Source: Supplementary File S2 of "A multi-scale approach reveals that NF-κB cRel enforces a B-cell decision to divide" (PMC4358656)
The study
The authors follow single primary mouse B cells in culture after stimulation through a Toll-like receptor, and combine the tracking with single-cell molecular assays and a computational model to study how growth, division and death of individual cells relate to the population response.

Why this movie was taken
It is the tracked video of the reference condition: wild-type naïve B cells purified from the spleen of 6- to 8-week-old mice and stimulated with 250 nM CpG (a TLR9 agonist), without inhibitor. Cells are in a 1,536-well plate at 37°C, 10% CO2. Single panel, phase contrast, 10× objective, no fluorescent marker. Coloured marks are overlaid on cells, apparently by the semi-automated tracking software; the text does not explain the colours, so they should not be read as a reporter. Images were acquired every minute for 6 days; the interval between movie frames is not stated, and no clock or scale bar is visible in the frames shown.

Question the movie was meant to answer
How do individual stimulated B cells and their descendants behave over time in size, division and death, and how does cell number change?

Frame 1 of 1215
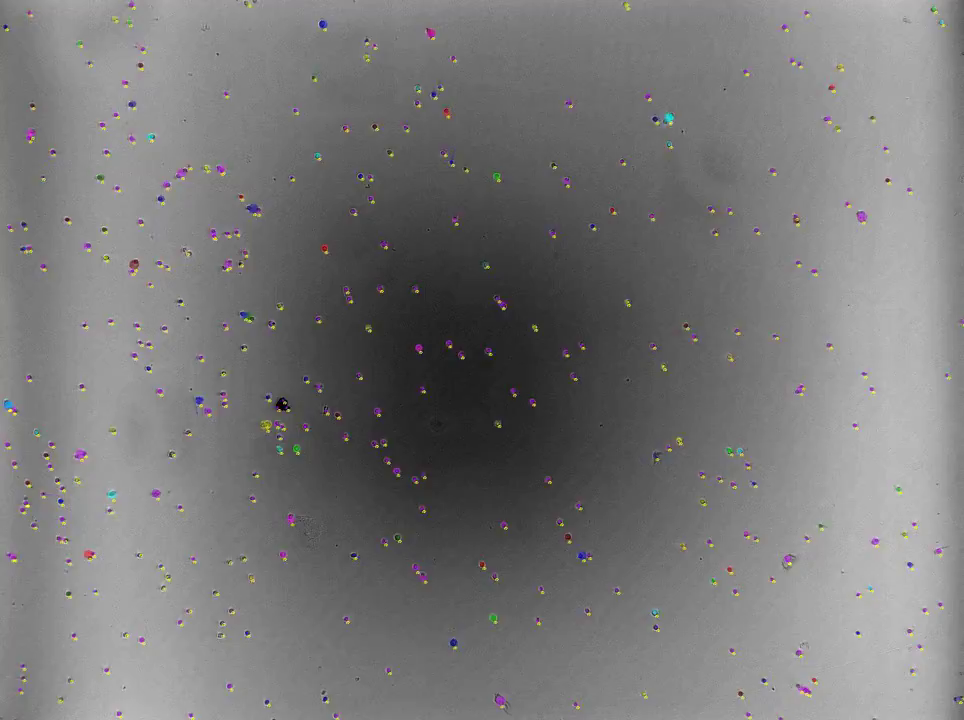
These are naïve splenic B cells, resting lymphocytes in G0 with little cytoplasm around a compact nucleus. CpG is taken up into endosomes and binds TLR9, which signals through MyD88 to NF-κB and other pathways. From other work, this raises survival proteins such as Bcl-xL and growth drivers such as Myc, so a responding cell enlarges for about a day or more before its first division, and its descendants then cycle faster. Purified B cells also die readily in culture without enough survival signal, so the population's size depends on how many cells enter growth, how often their progeny divide, and when they die or stop. Following individual cells and their descendants is meant to separate these contributions, which a bulk count would blend.

At this point the population looks largely unactivated. A few hundred cells lie scattered, mostly single, small and round, with no broad population of enlarged blasts and no large clusters of progeny. A few larger or irregular objects are probably clumps, dying cells or contaminating cells. Close pairs need not be sisters, since cells can settle together. One still image cannot show which small cells have received the TLR9 signal, nor which are already committed to dying.

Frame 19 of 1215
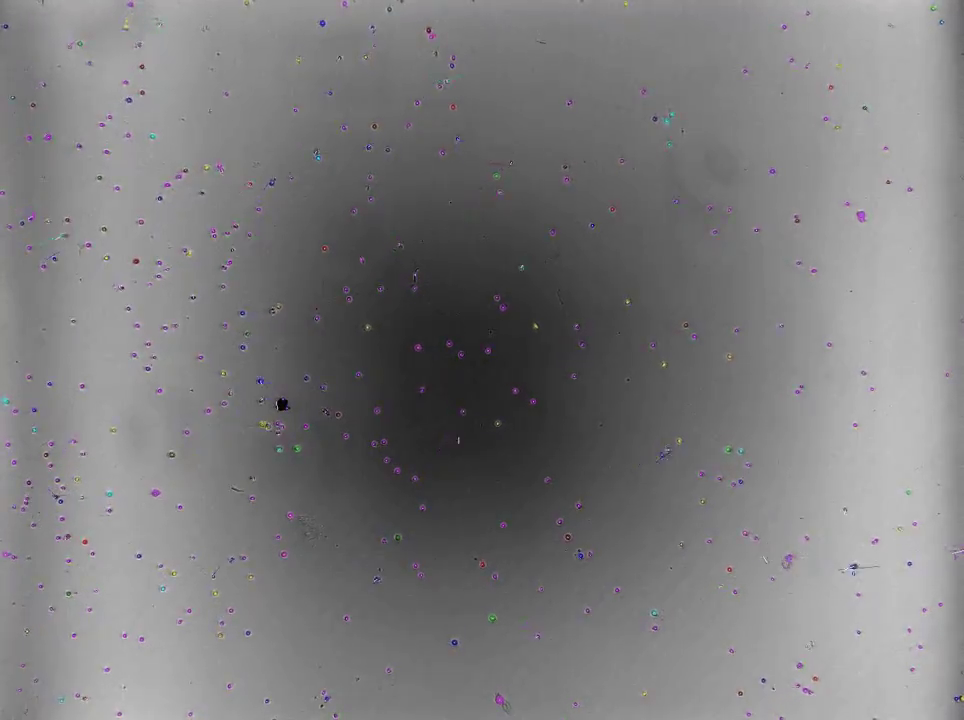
The B cells are probably still in the early, pre-division part of their response. Cell density stays similar, no growing clusters of progeny appear, and most cells remain small and round, with no general enlargement into blasts. This does not mean CpG has failed: from other work, TLR9 signalling and new transcription begin within hours, well before the increase in cell mass becomes obvious. I see no clear division, and deaths cannot be scored reliably at this magnification.

The visible change is in position. Most cells hold their places, while a few shift by several cell diameters as close neighbours stay put. That argues against flow through the whole well and suggests crawling by individual cells, although loosely settled cells could also be nudged locally. The thin straight streaks beside some cells may be tracking marks, so they are not evidence of cell extensions.

The smaller appearance since the first frame mostly reflects a changed overlay, which also exaggerated some of the "larger objects" noted earlier.

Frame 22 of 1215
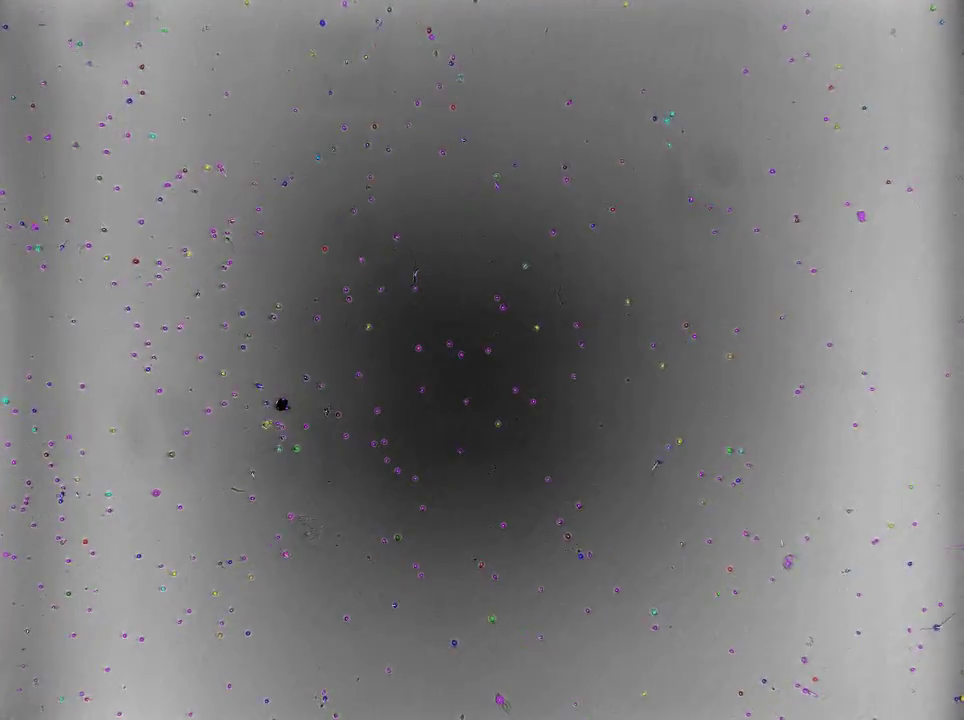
The B cells remain in the pre-division phase, with no convincing division, spread of progeny or general enlargement. That fits the biology: if the movie spans the full six days evenly, three frames amount to roughly twenty minutes, far too little for a G0 lymphocyte to build the ribosomes, protein and membrane of a blast. TLR9 signalling could be well under way without changing the cell's outline.

The cells do differ in motility. Near the well centre, most keep almost exactly their spacing, including a curved row of five or six, while a few nearby cells shift by about one or two diameters. This again argues against bulk flow. Probably these few have polarised their actin cortex and are crawling, but local drift of weakly attached cells remains possible. Stillness does not identify a dead or unresponsive cell, since resting B cells can sit still on plastic while alive.

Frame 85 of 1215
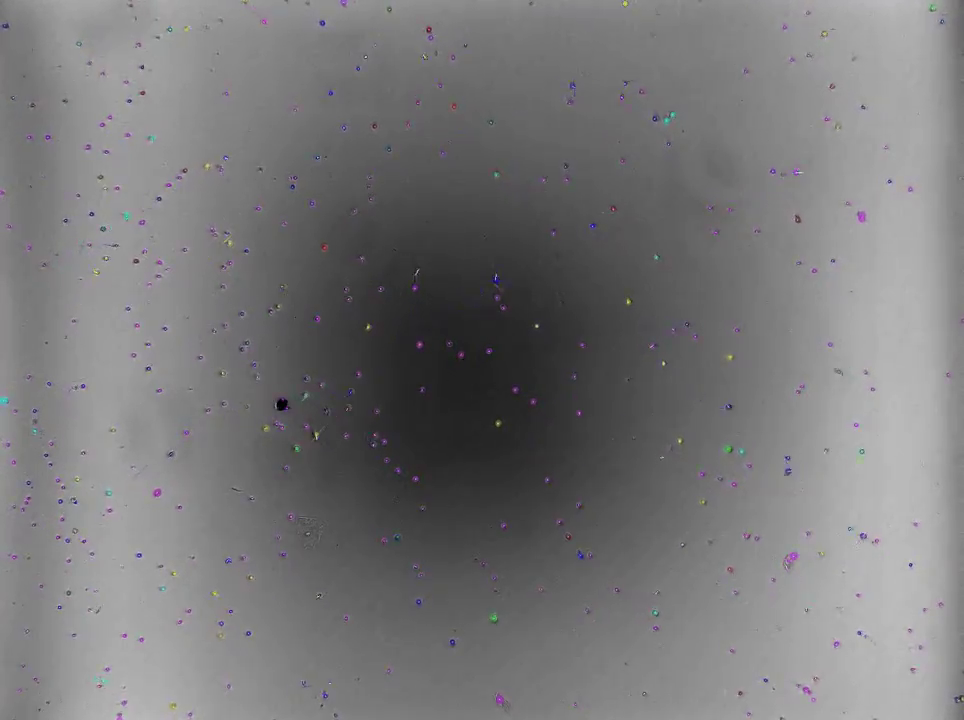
A minority of the B cells are crawling, and the rest remain in the resting-sized, pre-division state. What appears to be one cell sets off from left of the well centre and crosses toward it over some fifty frames, covering many cell diameters past neighbours that keep their places, and at the end it looks drawn out. Its path wanders back on itself before heading inward, and with stationary cells all around that makes local drift unlikely here; the cell probably pushes a polarised, actin-rich front and retracts its rear.

Another cell appears to crawl up to a stationary pair and then separate. That temporary trio is contact, not a birth, so a division call needs the parent's track.

If the movie spans six days evenly, about ten hours have passed. TLR9-driven transcription is probably well under way, yet I see no general enlargement. I see no convincing death either: resting-sized cells near the centre stay the same size and in place, and only the marks on some of them fade.

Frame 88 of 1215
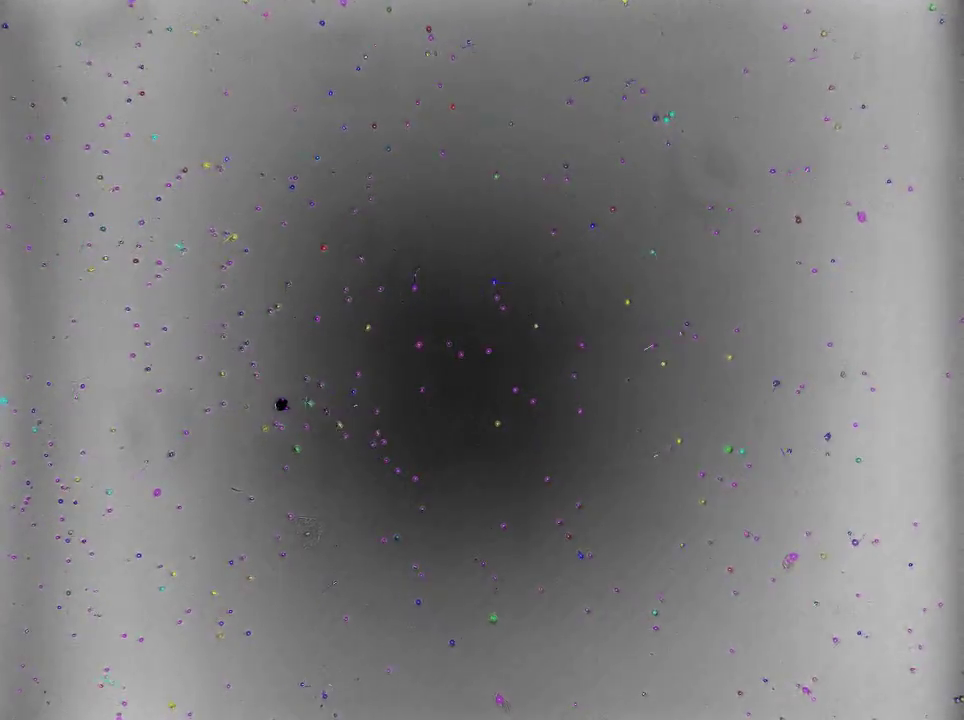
The B cells are still in their pre-division phase, and what this short interval shows is fast crawling by a few. On the left side of the well, what appears to be one cell travels roughly eight to ten cell diameters between frames 85 and 87 and then barely moves, while its neighbours keep their spacing. If the movie spans six days evenly, that is a few micrometres per minute, close to what is known for naïve B cells moving in lymph nodes. Probably an actin-driven run ended in a pause, although a mix-up of neighbouring cells cannot be excluded.

Near the well centre, the drawn-out cell is compact again after three frames, so its shape was either a passing polarisation or a track mark. The resting-sized cells around it stay in place and unchanged, so nothing here points to death.

I see no clear division or general enlargement, as expected over roughly twenty minutes.

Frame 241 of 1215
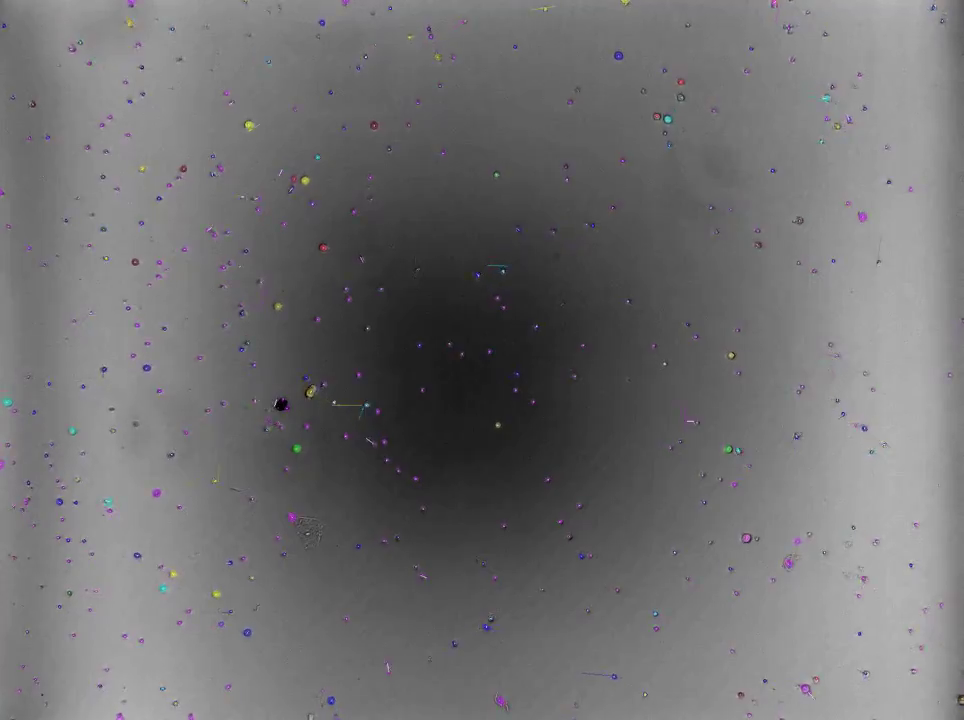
A minority of the B cells have grown into blasts and the first of them divides, so the response is splitting the population. If the movie spans six days evenly, about 18 hours passed, bringing it to roughly 29 hours, and scattered enlarged round cells, fewer than one object in ten, stand out among neighbours that stay resting-sized. Probably TLR9 signalling through NF-κB and Myc has switched these cells to making ribosomes, protein and membrane, ahead of DNA replication. In other work, B cells that grow in this way are protected from death and go on to divide, while non-growers die (PMC12139899).

In the upper right, a large blast that has stayed beside another enlarged cell is single at frame 226 and two smaller cells at 229, about 27 hours; one daughter then moves several diameters away. Near the dark debris, another large blast has become oval by frame 241, probably entering division.

Growth and motility overlap. In the upper left, what appears to be one cell crawls many diameters, settles by frame 165 and looks larger later. Most small cells, including the curved row, stay put and may be late responders, non-responders or dead. Total number stays similar, so a first division does not yet mean net expansion.

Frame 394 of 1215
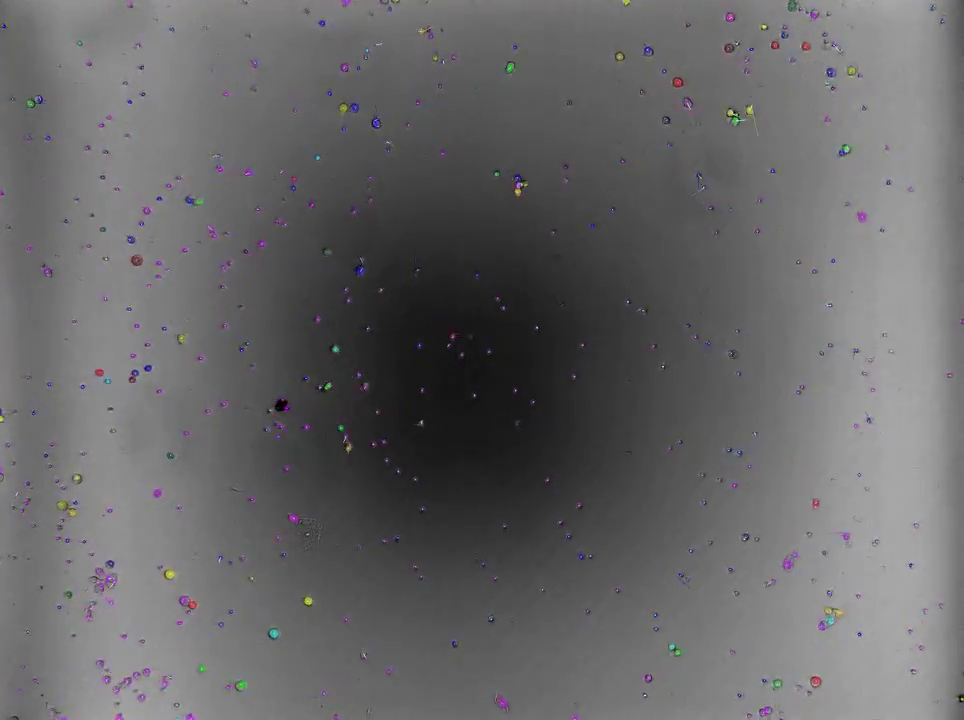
The activated minority of B cells is now dividing, so the response is local bursts of progeny among cells that never grew. If the movie spans six days evenly, this is about 47 hours, and enlarged cells have roughly doubled in number since frame 241.

One family can be followed. The oval blast by the debris separates into two by frame 244. One daughter grows while crawling to the well centre, is a single elongated cell at 319 and a pair at 322. The two daughters crawl up the well together, rest beside a small resident cell by 364, and are themselves dividing at 394. Successive divisions are thus about 8.5 to 9 hours apart, so after the long first growth phase the progeny cycle fast. A stationary blast in the upper well, left of the midline, also divides between frames 346 and 349, and one daughter crawls away. Groups of enlarged cells build up lower left and upper right, mostly after frame 343.

Not every activated-looking cell yields progeny: a stationary central cell turns into a pale, ragged remnant after about frame 320 without splitting, probably by dying. The resting-sized curved row persists, so expansion rests on few founders.

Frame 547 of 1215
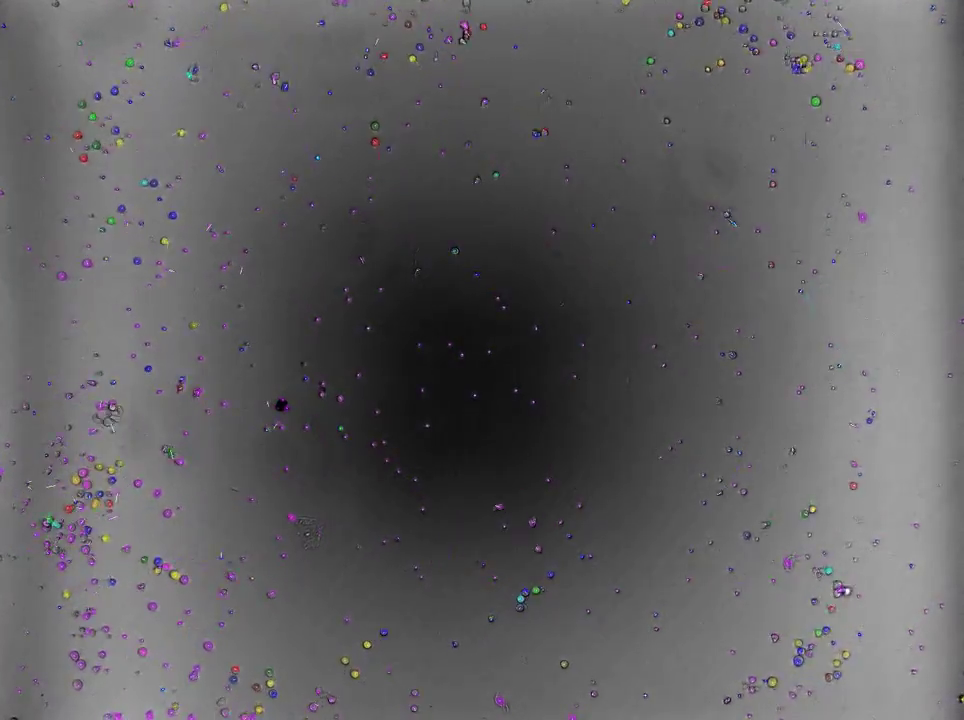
The activated B cells are expanding in number because blasts and their daughters keep growing back and dividing. If the movie spans six days evenly, this is about 65 hours, and enlarged cells have multiplied again, most densely along the lower left and also at the upper left, upper right and lower right. Rapid G1 growth, probably under Myc, would let daughters regain the size to divide.

The stationary blast in the upper well shows this directly. It is one large cell at frame 415 and two smaller ones at 418; one daughter moves away, and the other enlarges in place and divides again between 475 and 478. The gap is about 7 hours, and the interval before it about 8, so this line cycles quickly while its resting-sized neighbours stay unchanged. Its latest two daughters remain enlarged and close together up to 547.

The progeny also disperse. The tight group near the well centre loosens by frame 419, and motile pairs cross that region, leaving few large cells there, so peripheral crowding combines birth with migration. The curved row remains resting-sized, still consistent with few founders. Deaths cannot be counted reliably here.

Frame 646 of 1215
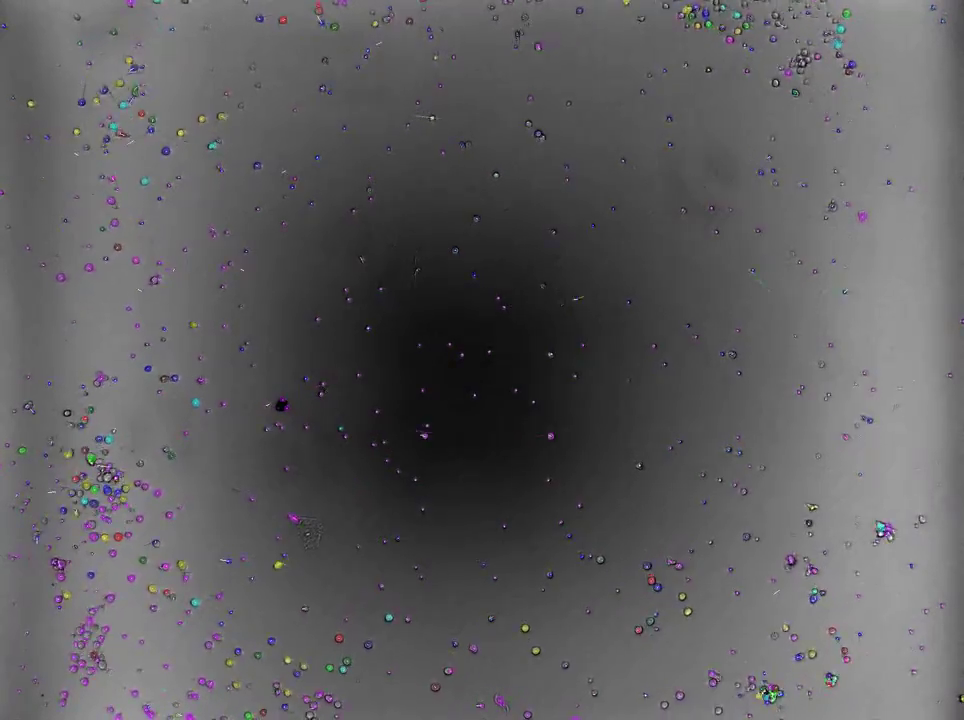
The activated B cells are still dividing, and they now also behave as adhesive, motile groups. If the movie spans six days evenly, this is about 77 hours. In the lower well, four blasts that started the interval in or near a chain divide almost together: three split between about frames 598 and 607 and a fourth by 613, all within two hours. If they are kin, this fits the inherited tendency to divide known for B lymphocytes (PMC3880260). Their daughters drift and crawl rightward and spread. In the upper well, the long-followed blast divides once more between 562 and 565, about 10 hours after its last division, a slower cycle; its earlier sister had already left, and these daughters also move off.

Local density is nevertheless a poor count of births. On the left side, a clump of enlarged cells stays above the crowded zone until about frame 613, then appears to shift into it by 629, making one dense aggregate. In other work, activated B cells stick together through LFA-1 and ICAM-1; that probably holds these clumps, while crawling members drag them. A second clump near the right edge also moves as a unit.

The curved row remains in place and resting-sized, so the split between responders and non-growers persists.

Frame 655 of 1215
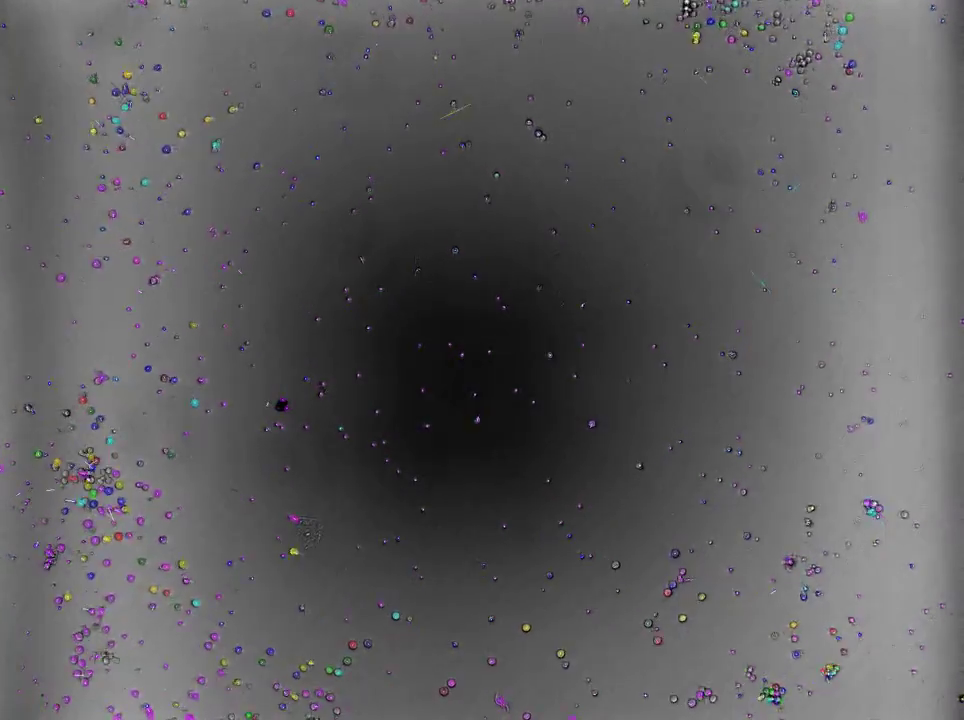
The activated B cells are mainly changing position and contacts, with no clear division or net expansion. If the movie spans six days evenly, about an hour passes, much shorter than a lymphocyte cycle, so few births would be expected.

The left aggregate rearranges: its core loosens and shifts slightly upward and left, and a small clump below it becomes elongated. The right-edge clump stays put until about frame 651, then moves upward as a unit by 655. Weak, renewable adhesions, probably LFA-1–ICAM-1, would let motile members pull on or swap neighbours without breaking up the group.

Near the well centre, two cells travel steadily rightward by several diameters past resting-sized neighbours that hold their places. Several enlarged cells in the lower right half also shift rightward together, but others there move the opposite way, and small cells between them do not move at all. Crawling is therefore the likelier main cause, although a gentle local drift of loosely attached blasts could add to it. The curved row stays in place and resting-sized.

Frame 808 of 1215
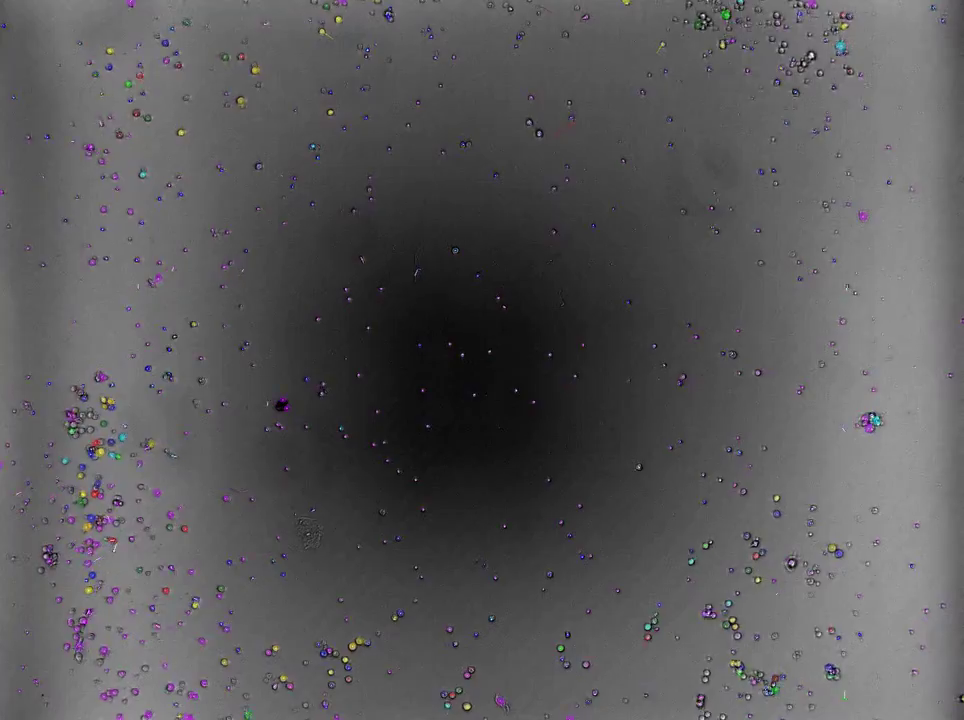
The activated B cells are slowing down: early in the interval they still regroup, and by its end most hold their places. If the movie spans six days evenly, about 18 hours pass, reaching roughly 96 hours. The share of enlarged cells that shift over some 40 minutes falls gradually from about half to about a fifth, on the left, upper right and lower right alike. The left aggregate breaks up by frame 706 and a compact clump re-forms at its upper edge by 731. The right-edge clump moves upward, drops back near 676, climbs again and settles by about 730. A gradual, well-wide slowing could mean that TLR9-driven growth and crawling are waning or that some still cells are dying. In other work, B cells that go on to divide also move more slowly in later generations (PMC3880260), so slowing need not mean death.

Enlarged cells have stopped increasing and become somewhat fewer by the end, although they remain common in the lower right. Probably births are now offset by death and by daughters that no longer regain size; from other work, CpG-activated B cells divide a limited number of times before stopping or dying. Stillness alone cannot distinguish these fates. The curved row remains resting-sized.

